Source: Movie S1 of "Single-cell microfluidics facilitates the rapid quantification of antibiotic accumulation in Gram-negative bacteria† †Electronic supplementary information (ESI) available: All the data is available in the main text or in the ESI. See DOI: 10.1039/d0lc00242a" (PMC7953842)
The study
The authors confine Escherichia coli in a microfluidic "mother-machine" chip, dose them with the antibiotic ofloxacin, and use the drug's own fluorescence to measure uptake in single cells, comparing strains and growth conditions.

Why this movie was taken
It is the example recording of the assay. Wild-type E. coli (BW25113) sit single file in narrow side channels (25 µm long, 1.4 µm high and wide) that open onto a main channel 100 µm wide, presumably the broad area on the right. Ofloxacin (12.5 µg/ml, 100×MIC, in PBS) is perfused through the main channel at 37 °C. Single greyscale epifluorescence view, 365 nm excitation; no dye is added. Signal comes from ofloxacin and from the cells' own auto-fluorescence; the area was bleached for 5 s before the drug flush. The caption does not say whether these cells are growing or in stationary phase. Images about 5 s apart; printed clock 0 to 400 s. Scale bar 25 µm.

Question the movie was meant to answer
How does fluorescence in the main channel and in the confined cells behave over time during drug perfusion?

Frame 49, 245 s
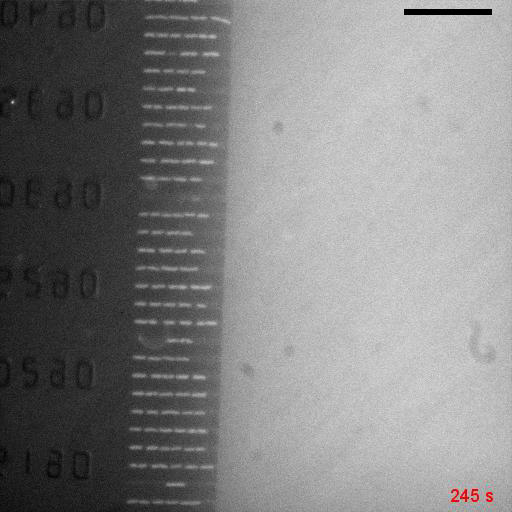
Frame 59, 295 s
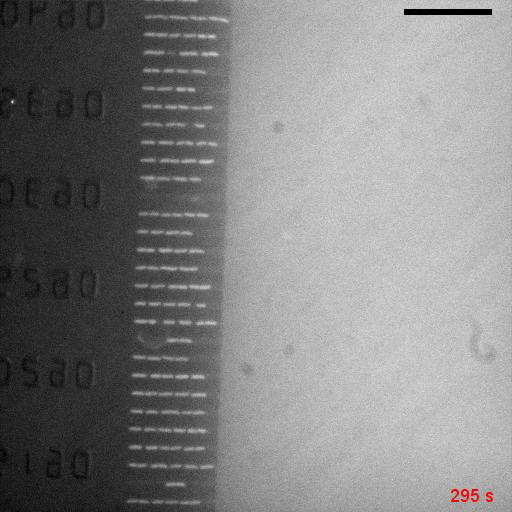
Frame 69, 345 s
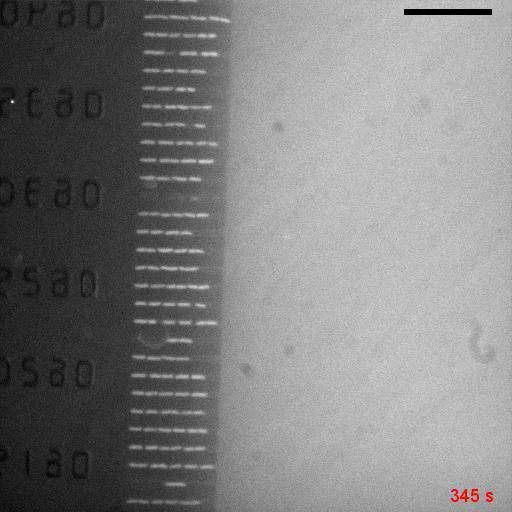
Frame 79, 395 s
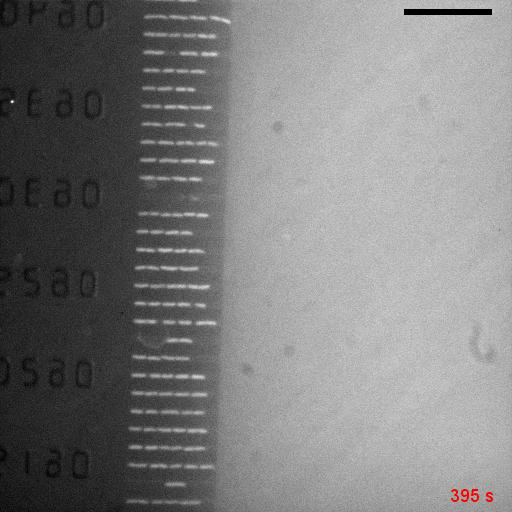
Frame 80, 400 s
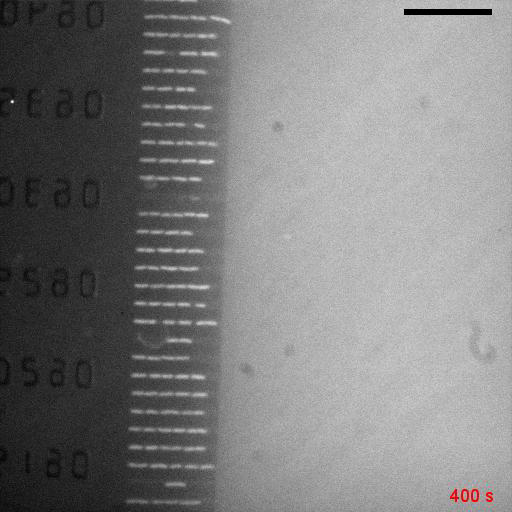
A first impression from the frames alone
Cells keep brightening for more than two minutes after the drug outside has peaked and begun to fade. Seen: the main channel peaks near frame 52 and then slips by about 5% by the end. The rods' signal above their surroundings keeps rising, more and more slowly, in nearly every row, including at the closed ends. Opposite trends argue against spill-over from the channel or a lamp drift. Established: ofloxacin enters through porins and across the inner membrane, binds gyrase and topoisomerase IV on DNA, and is partly pumped out by AcrAB-TolC; quinolone fluorescence also depends on its chemical surroundings (pH, metal ions, binding). Inference: either net entry is still positive, or drug already inside is becoming brighter as its binding, pH or ion environment changes, or the repeated 365 nm light is making a fluorescent product. The movie cannot choose between a change in amount and a change in brightness per molecule.

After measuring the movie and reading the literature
Bacteria keep gaining drug signal after outside level peaks
After the fluorescent antibiotic outside reaches its highest level, most of the trapped bacteria in this one recording go on brightening for about two more minutes, most simply because drug enters and binds inside cells more slowly than the outside level changes; the paper itself plots and models this.

What cannot be tested comes first: there is one movie, and it has no washout, sparse-exposure run or chemical calibration. The cause of the rise is therefore inferred.

The observation itself is correct. Ofloxacin fluorescence in the main channel peaks at frames 50-55 and slips about 5% by frame 80. Over that interval the confined bacteria, above local background, brighten by a median 26%, in 128 of 129 positions, with a significant upward slope in 119 of 129. Choosing cells on earlier frames gives the same size. The rise slows. In the last minute the mean still climbs, but only 62 of 129 positions do so significantly on their own; none falls significantly. A few positions, and the lone cell in row 484, are close to a plateau. Closed-end cells rise too, by 20% against 28-29% nearer the channel.

Imaging artefacts do not account for it. Registration and focus are steady, no frames repeat, rows do not shorten after frame 52, and five empty stretches, a dim object and an inert blob stay nearly flat.

The simplest biology is delayed filling: drug crosses two membranes and meets binding sites. A one-pool uptake model driven by the measured channel signal already predicts about a 20% further rise against 25% observed. It is not a perfect fit. Residuals are structured, the input is uncertain because early channel signal may include residual medium, and deeper cells equilibrate faster than shallow ones, unexplained.

The paper supplies controls the first reader asked for. Drug-free cells under the same protocol stay flat. Cells lacking OmpF and stationary cells end lower, while loss of TolC does not raise the signal, so the movie says nothing for efflux. The authors argue that pH, solvent and metabolite effects are small. Exposure is 10 ms per frame and under 5% of cells become leaky.

Most importantly, the behaviour is already plotted. Fig. 2 WT(G) and Fig. S1A,C show the channel overshoot beside cell curves still climbing at 400 s, matching my traces. Fig. S8 gives all 15 runs. The model has cytoplasmic drug rising after outer compartments level off, and the text calls longer uptake biphasic.

Verdict: real, ordinary, in the source paper. Only the share due to brightness per molecule remains open.

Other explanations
1. Lamp drift, focus, spill-over, frame or selection artefact: under 2%. Bath falls, focus is steady, five empty stretches and an inert blob stay flat, selection on early frames gives the same ratio.
2. Light-driven autofluorescence without drug: about 2%. PBS control, same protocol, flat for 400 s in 103 cells (Fig. S1B,D). This is the first reader's refuting test and it did not refute.
3. Drug-induced metabolite fluorescence: about 5% as main cause. Authors bound it at 33% of the signal if all metabolites doubled; they say it cannot be measured directly. Not excluded as a contributor.
4. Brightness per molecule rising with binding, pH or ions: about 10% as main cause. Supplement Note 4 argues yield is stable near physiological pH and in water-rich solvent; binding and metal ions are untested.
5. Fluorescent photoproduct: about 2%. 10 ms per frame, about 0.8 s in all. In solution, ofloxacin-like fluorescence falls 40% over 24 h UVA with slight rises in other components; different dose, no cells, so not decisive.
6. Leaky membranes: about 1%. Under 5% of cells stain with propidium iodide.

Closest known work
PMC7953842 (source; opened): nearest. Same data, plotted and modelled. Left as new: nothing beyond the per-position counts.
PMC9173744 (opened, passages): mother-machine uptake of fluorescent antibiotic probes, a ciprofloxacin probe included, rising to saturation. Differs: labelled probes, longer times.
PMC7189378 (opened, passages): fluoroquinolones in E. coli by intrinsic fluorescence; accumulation plateau at 5 min of incubation. Differs: static sampling; here cells saw near-full dose for only about 3 min.
PMC3373604 (opened, passages): intrinsic quinolone fluorescence in single bacteria, deep UV; no live time course in the passages seen.
PMC9864895 (opened, passages): ofloxacin photolysis in solution; bears only on the photoproduct rival.
Source reference 31 (population uptake, fast then biphasic) was not opened; known only through the source text.

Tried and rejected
Drift, focus, repeated frames, cell shortening, bath spill-over and late-bright cell selection: none explains the rise. Gating the bath input at frame 30 worsened the one-pool fit. Weaker, faster filling at closed ends was considered as a depth effect; one field cannot separate supply, cell age, light and background. Two stretches first chosen as empty (y=376, x 192-210; y=286, x 136-150) contain cells and brightened like cells, so they are not negatives. Alternative cell selections put some positions below 1 (e.g. 286,212 at 0.74; 340,142 at 0.79), in rows with ragged spacing or debris; not resolved further. Searches found no separate report.

